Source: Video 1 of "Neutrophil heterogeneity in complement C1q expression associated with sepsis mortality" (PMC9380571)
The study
The authors examine C1q made by neutrophils in septic patients and in mouse sepsis models. Part of the work images neutrophils in the lung microcirculation of living mice given PBS, LPS (to model sepsis-induced acute lung injury), or LPS plus C1q protein.

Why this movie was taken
It is the PBS control (naive mouse, no LPS) for the lung imaging set. The lung was filmed through a pulmonary imaging window with a video-rate laser scanning intravital microscope. Red: neutrophils, labelled with injected anti-Ly6G. Green: blood vessel endothelium, labelled with anti-CD31. Blue: FITC-dextran injected by the tail vein, showing blood flow. Colours are as given for the matching figure. The file opens with a title card, followed by a single merged field. A clock is printed at top left (last frame 00:17); the legend says time is marked as minutes, but whether the digits are minutes:seconds or hours:minutes is unsure. Scale bar 50 µm.

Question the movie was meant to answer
Where are neutrophils in the lung capillaries of a PBS-treated mouse, how many are there, and do they move or stay in place?

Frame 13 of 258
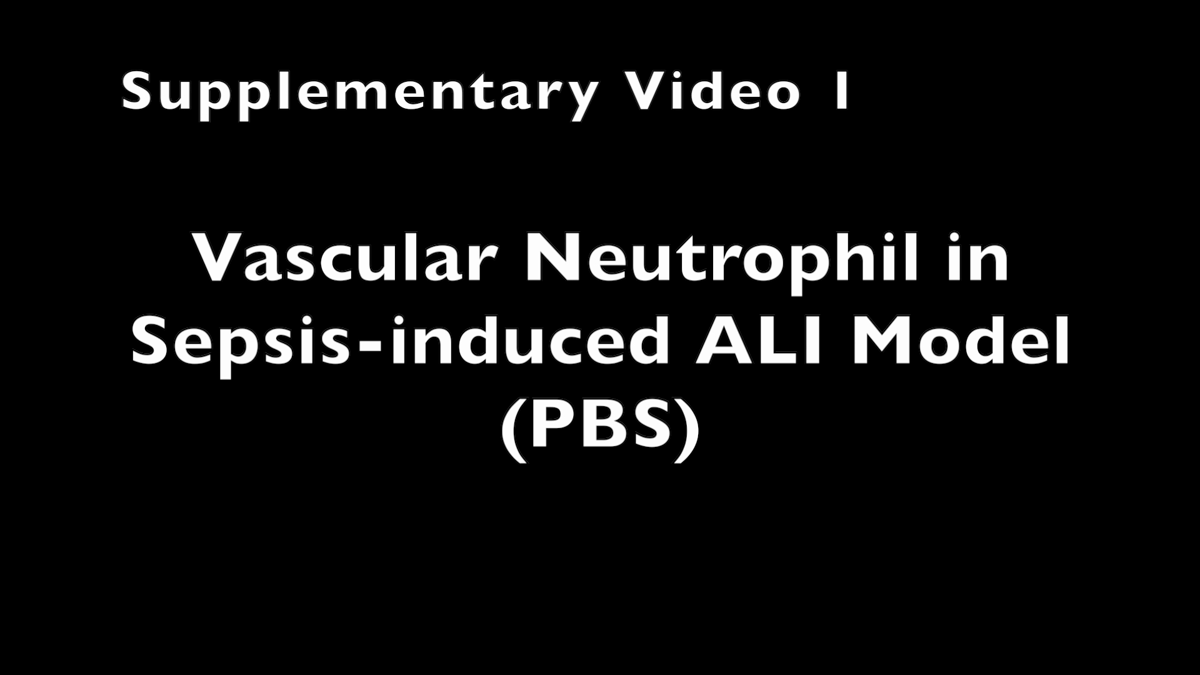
The lung's alveolar capillaries form a dense mesh around the air sacs, lined by thin endothelial cells that carry CD31. Many of these segments are narrower than a neutrophil, about 5 µm or less against a cell of roughly 7 to 8 µm in mouse. In healthy lungs, other work shows that neutrophils must therefore deform to pass, so they travel more slowly than red cells and plasma. Some pause for seconds to minutes, forming a marginated pool even without inflammation. LPS is known to stiffen neutrophils and raise their integrin adhesion, so they lodge, cluster and can block flow; the wider study asks whether added C1q alters this.

This mouse received only PBS, so it sets the baseline: how many Ly6G-labelled neutrophils occupy the capillaries, and whether they pass through or stay. FITC-dextran marks the flowing plasma, so a segment lacking it may be blocked or simply unperfused. I would expect sparse neutrophils, some moving and some briefly held, in well-perfused vessels, though anti-Ly6G itself could slightly affect their behaviour.

The frame is still the title card, naming the PBS condition. No tissue is visible, so the state of the lung cannot yet be judged.

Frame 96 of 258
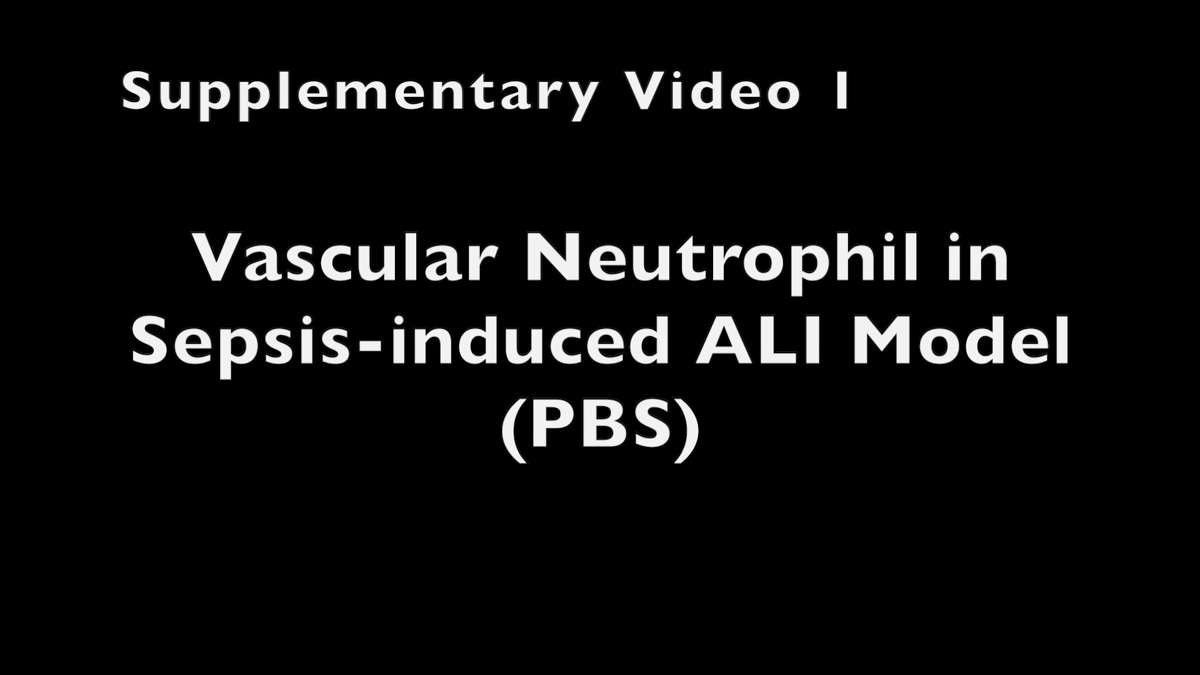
The lung has still not come into view: the title card for the PBS condition remains on screen, so this interval tells us nothing about neutrophil number, position or movement, nor about perfusion. The expectation of sparse, partly mobile neutrophils in well-perfused capillaries stays untested.

When tissue appears, the useful test is to follow each Ly6G-labelled cell against the CD31-lined walls. A neutrophil that holds the same place while FITC-dextran still fills the segments around it would be retained at that spot, either squeezed in a narrow segment or adhering to endothelium; position alone would not separate these. A cell seen only once may have passed through with the flow. Because other work finds pauses of seconds to minutes in healthy lungs, a stationary cell in this mouse would not by itself mean inflammation.

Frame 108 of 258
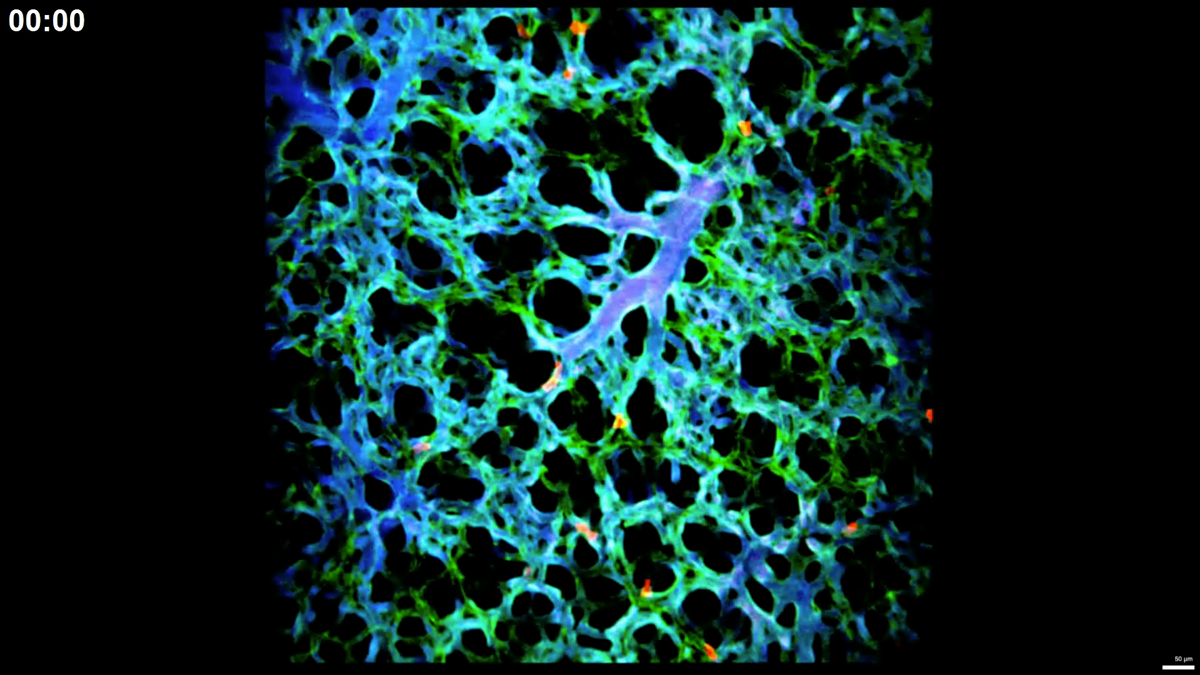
The capillary bed is perfused and holds few neutrophils, as expected for a lung without LPS. FITC-dextran fills most of the CD31-lined mesh around the dark air spaces, along with a larger vessel that branches into it. Whether that vessel is an arteriole or a venule cannot be told without flow direction. Some segments show CD31 with little dextran; they may be briefly unperfused or simply lie at another depth.

Roughly a dozen Ly6G-labelled spots are scattered through the field, mostly in capillary walls between air spaces, with none obvious in the lumen of the large vessel. One signal lies at that vessel's narrow end, stretched along the edge of an air space, which fits a neutrophil deforming to enter a capillary, though it could be two adjacent cells. This placement fits slow capillary transit and the marginated pool, but this is the first tissue frame, so who moves and who stays remains open.

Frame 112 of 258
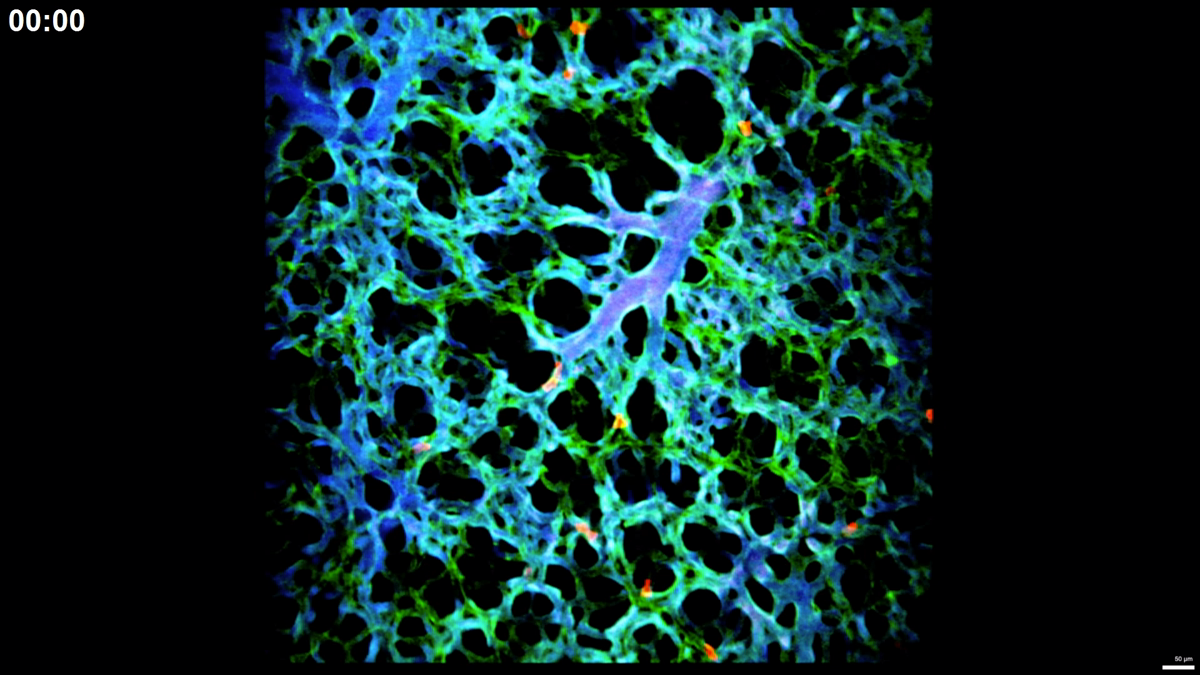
The lung shows no measurable change here: every Ly6G-labelled neutrophil keeps its place and shape, including the stretched signal at the narrow end of the branching vessel, and FITC-dextran fills the same segments. The clock still reads 00:00, so this is probably one time point held over several frames. The stillness therefore cannot count as retention or adhesion, and segments poor in dextran cannot yet be called blocked.

The branching vessel's lumen carries a faint, diffuse signal in the Ly6G channel as well as dextran, while the large vessel at the field's edge shows much less. This might come from neutrophils passing too fast to resolve if frames were averaged, from unbound antibody in plasma, or simply from background. If the first is right, the discrete spots would be mainly the slow or paused cells, and the count would miss fast-flowing ones.

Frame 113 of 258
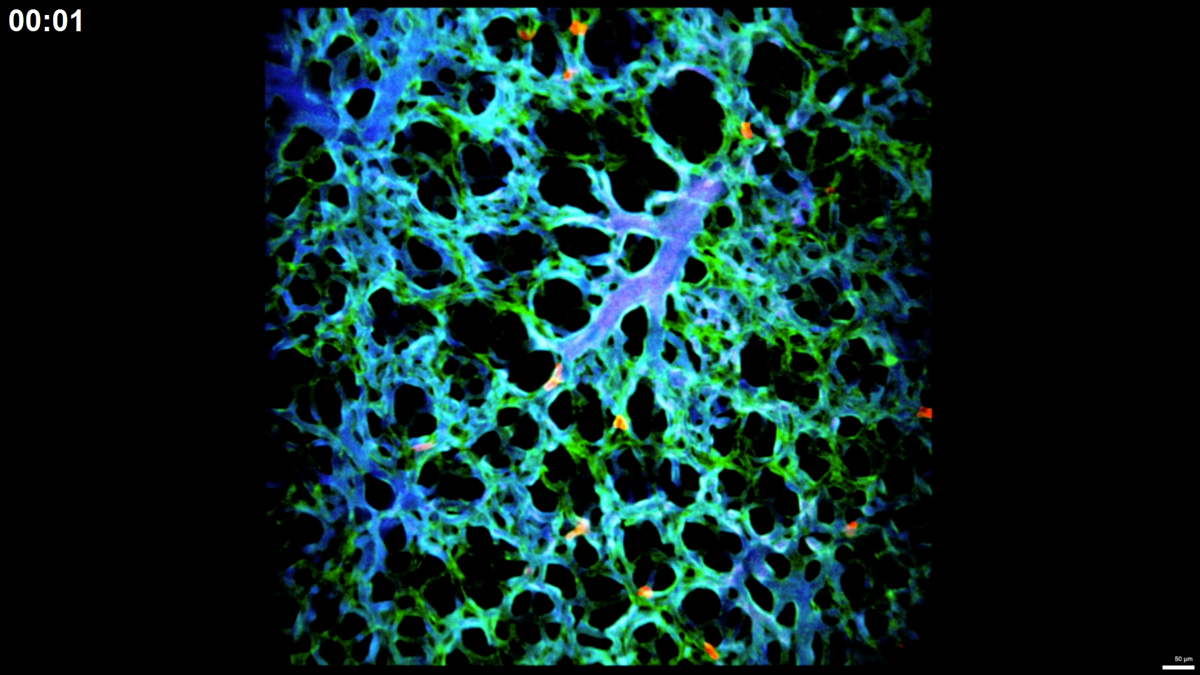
Most of the lung's neutrophils stay in their capillary segments across this first clock step, but a few reshape or shift by about a cell length or less. Between air spaces in the lower field, one Ly6G-labelled cell changes from leaning one way to leaning the other, apparently turning into a different arm of a capillary junction. A nearby cell goes from upright to more sideways, and the cell at the tissue's edge extends further into view. The surrounding CD31 mesh barely moves, so breathing does not explain this.

If the step is a minute, crawling or slow squeezing could account for it; if it is a second, being pushed by flow is more likely. One cell replacing another is also possible.

The stretched signal at the branching vessel's narrow end persists while dextran still fills the surrounding capillaries, so its holding has not visibly stopped local perfusion. One step cannot separate a tight fit from adhesion.

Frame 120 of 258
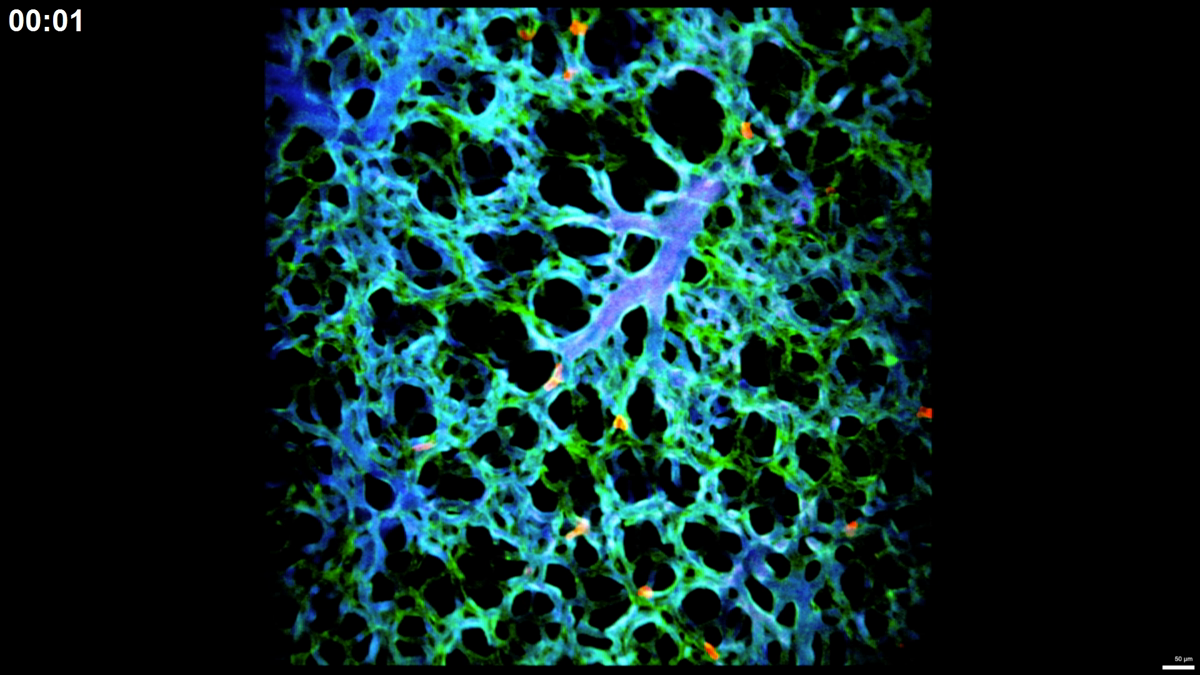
The lung shows no biological change here: every Ly6G-labelled neutrophil, the CD31-lined mesh and the FITC-dextran filling are the same, and the clock stays at 00:01. This is probably one time point held on screen, so the stillness adds no evidence of retention or adhesion. The reshaping described at the last clock step came between two such time points, so the path those cells took was not seen, and a neutrophil that crossed the field within a step would be missed.

The held view does confirm the baseline distribution at this instant: about a dozen neutrophil signals lie apart from one another in capillary segments, without large clusters. By the printed scale bar, many signals span roughly 20 µm or more, long for one rounded mouse neutrophil. They may be stretched cells, close pairs or blurred signals, or the bar may not match the field, so the count is of signals rather than certain single cells.

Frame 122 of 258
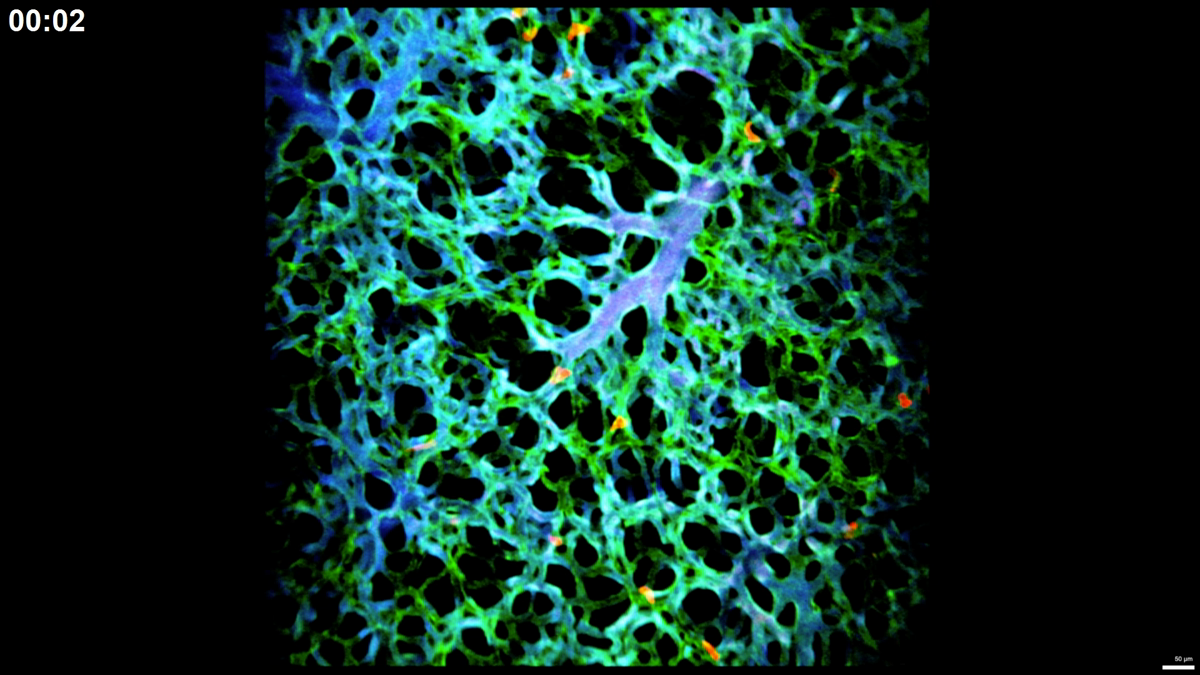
Neutrophils in this PBS-treated lung are mobile to different degrees: over this clock step a few change place or shape, while most stay put. The Ly6G-labelled cell at the branching vessel's narrow end shortens from a stretched form to a compact one lying across the capillary junction, without clearly advancing. It may have relaxed after squeezing in, or be turning toward another branch; a cell so changeable in shape is not rigidly wedged, though it could still be adherent.

In the lower field, the neutrophil that turned earlier has left its junction, and a smaller signal appears one or two segments away. The cell at the tissue's edge moves inward by a similar distance, about 35–40 µm by the printed bar. If these are the same cells, that would be fast for crawling in a minute, but slow beside typical capillary blood flow if the step is a second. Dextran still fills the surrounding mesh, so local perfusion continues.

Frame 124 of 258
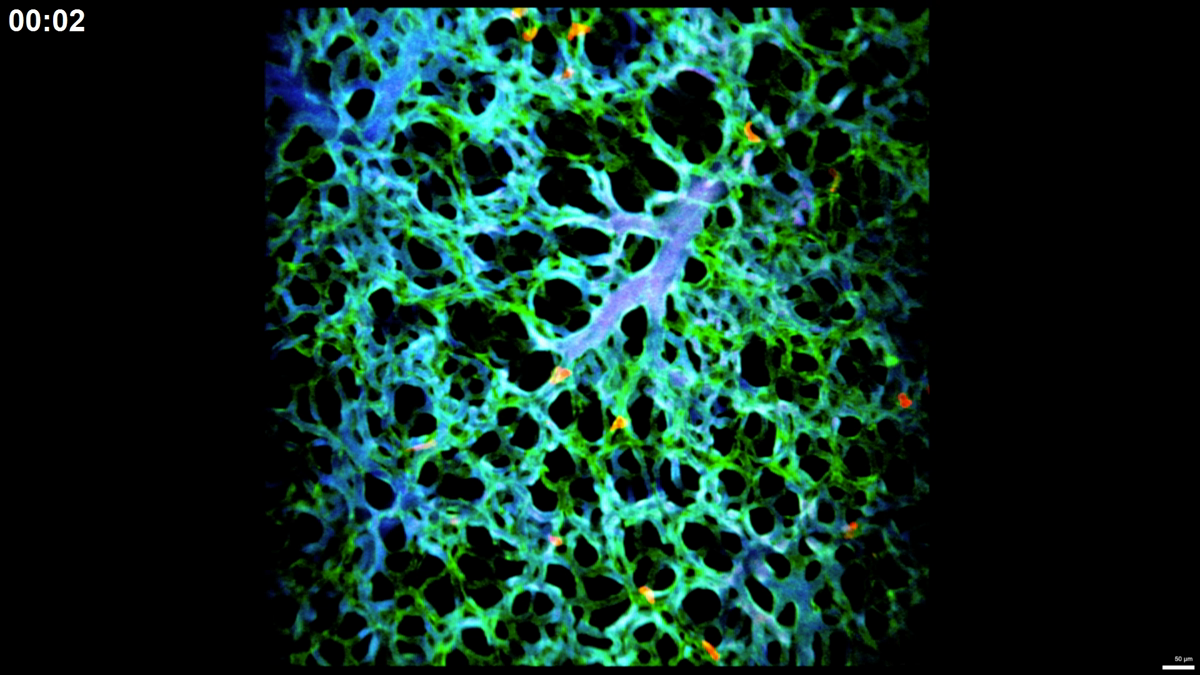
The lung shows no biological change here: each Ly6G-labelled neutrophil keeps its place and outline, FITC-dextran fills the same vessels, and the clock stays at 00:02. This is probably the same time point held on screen, so it adds no evidence of retention.

The held view does let neutrophil position be compared with perfusion. The compact cell at the branching vessel's narrow end sits among dextran-filled capillaries, so plasma still reaches its surroundings. A second neutrophil, a few segments away, lies at a junction where the adjoining segments show CD31 but little dextran. That cell could be limiting flow locally, or it could simply have settled where flow was already low. Many other dextran-poor segments hold no visible neutrophil, so neutrophil plugging cannot explain most of them; uneven perfusion, which is normal in lung capillaries, or differences in depth are more likely.

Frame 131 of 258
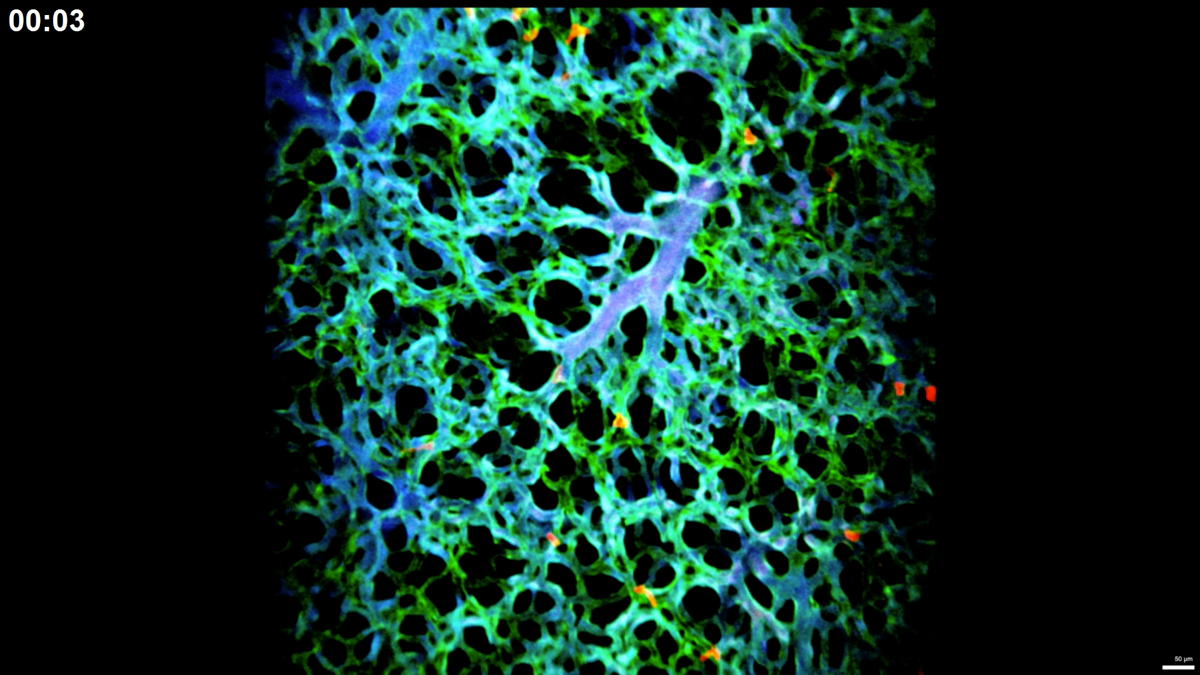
The neutrophil at the branching vessel's narrow end loses most of its Ly6G signal over this clock step, leaving a small, faint remnant at the junction. It may have squeezed on into a capillary, or one of two adjacent cells may have gone, but no clear new signal lies just downstream. The capillary mesh also changes more in this step than in the earlier ones, so the lung has probably shifted slightly in depth, and the cell could simply be slipping out of the focal plane. Departure and continued retention therefore remain equally possible. Dextran filling nearby looks the same before and after, so nothing suggests the cell had been blocking flow.

Other neutrophils hold their places but reshape. The one beside the largest air space changes from a crescent to a compact wedge, and one near the lower border turns sideways, as expected of deformable cells fitting into different capillary arms. A second signal appears at the tissue's edge, but the visible field also extends slightly there, so it need not be a new arrival. No cluster is forming.

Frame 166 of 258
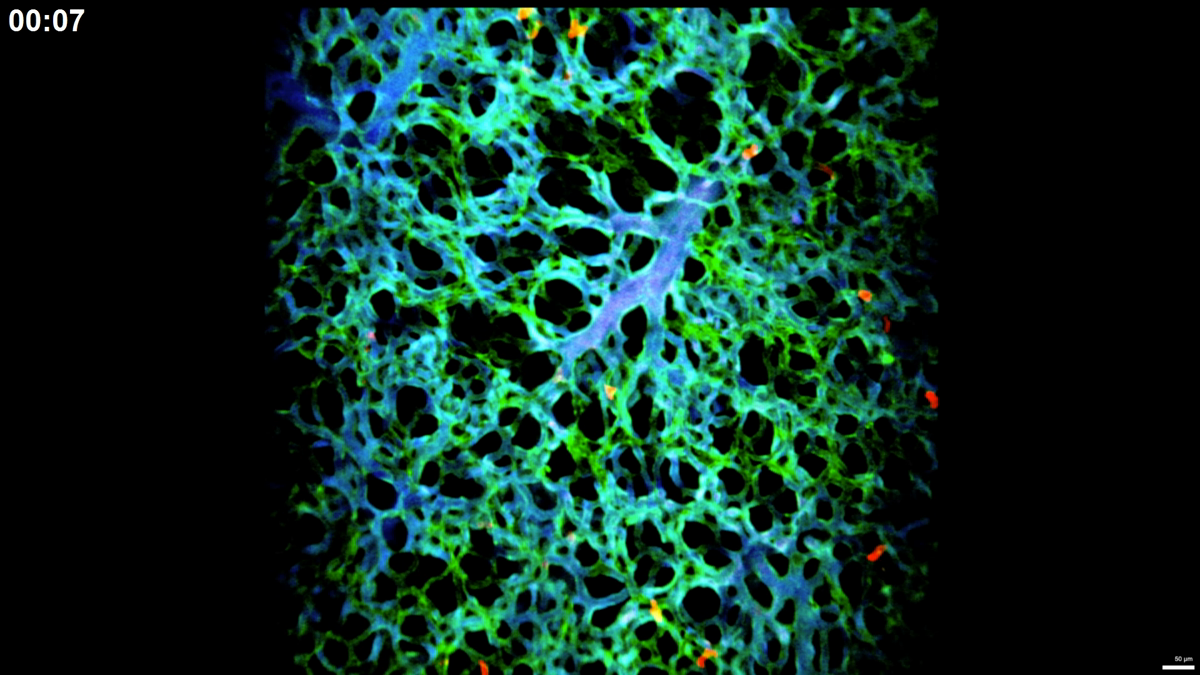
Neutrophils here travel through the capillaries by moving, pausing and moving again, each at its own pace. The wedge-shaped Ly6G-labelled cell beside an air space lengthens by 00:04, reaches the next junction toward the branching vessel by 00:05, then stays there to 00:07 while changing shape. Stretching before it advances fits squeezing through a narrow segment or crawling; if the vessel is an arteriole, moving toward it would favour crawling against flow. Near the tissue's edge, what is probably one cell covers several segments stepwise, roughly 150 µm by the doubtful scale bar.

Others are held. Near the field's margin, a Y-shaped neutrophil keeps its arms in the branches of one capillary junction throughout, as it has since tissue first appeared. It reshapes slightly but does not commit to any branch, so either a tight fit or adhesion could hold it.

Two signals in the lower field vanish by 00:05 and others appear elsewhere, so cells pass through or leave the focal plane; the mesh there changes too, which makes focus a real possibility. The mesh stays dextran-filled and no large cluster forms, as expected without LPS. The signal at the branching vessel's narrow end persists but fades further, so its fate is still open.

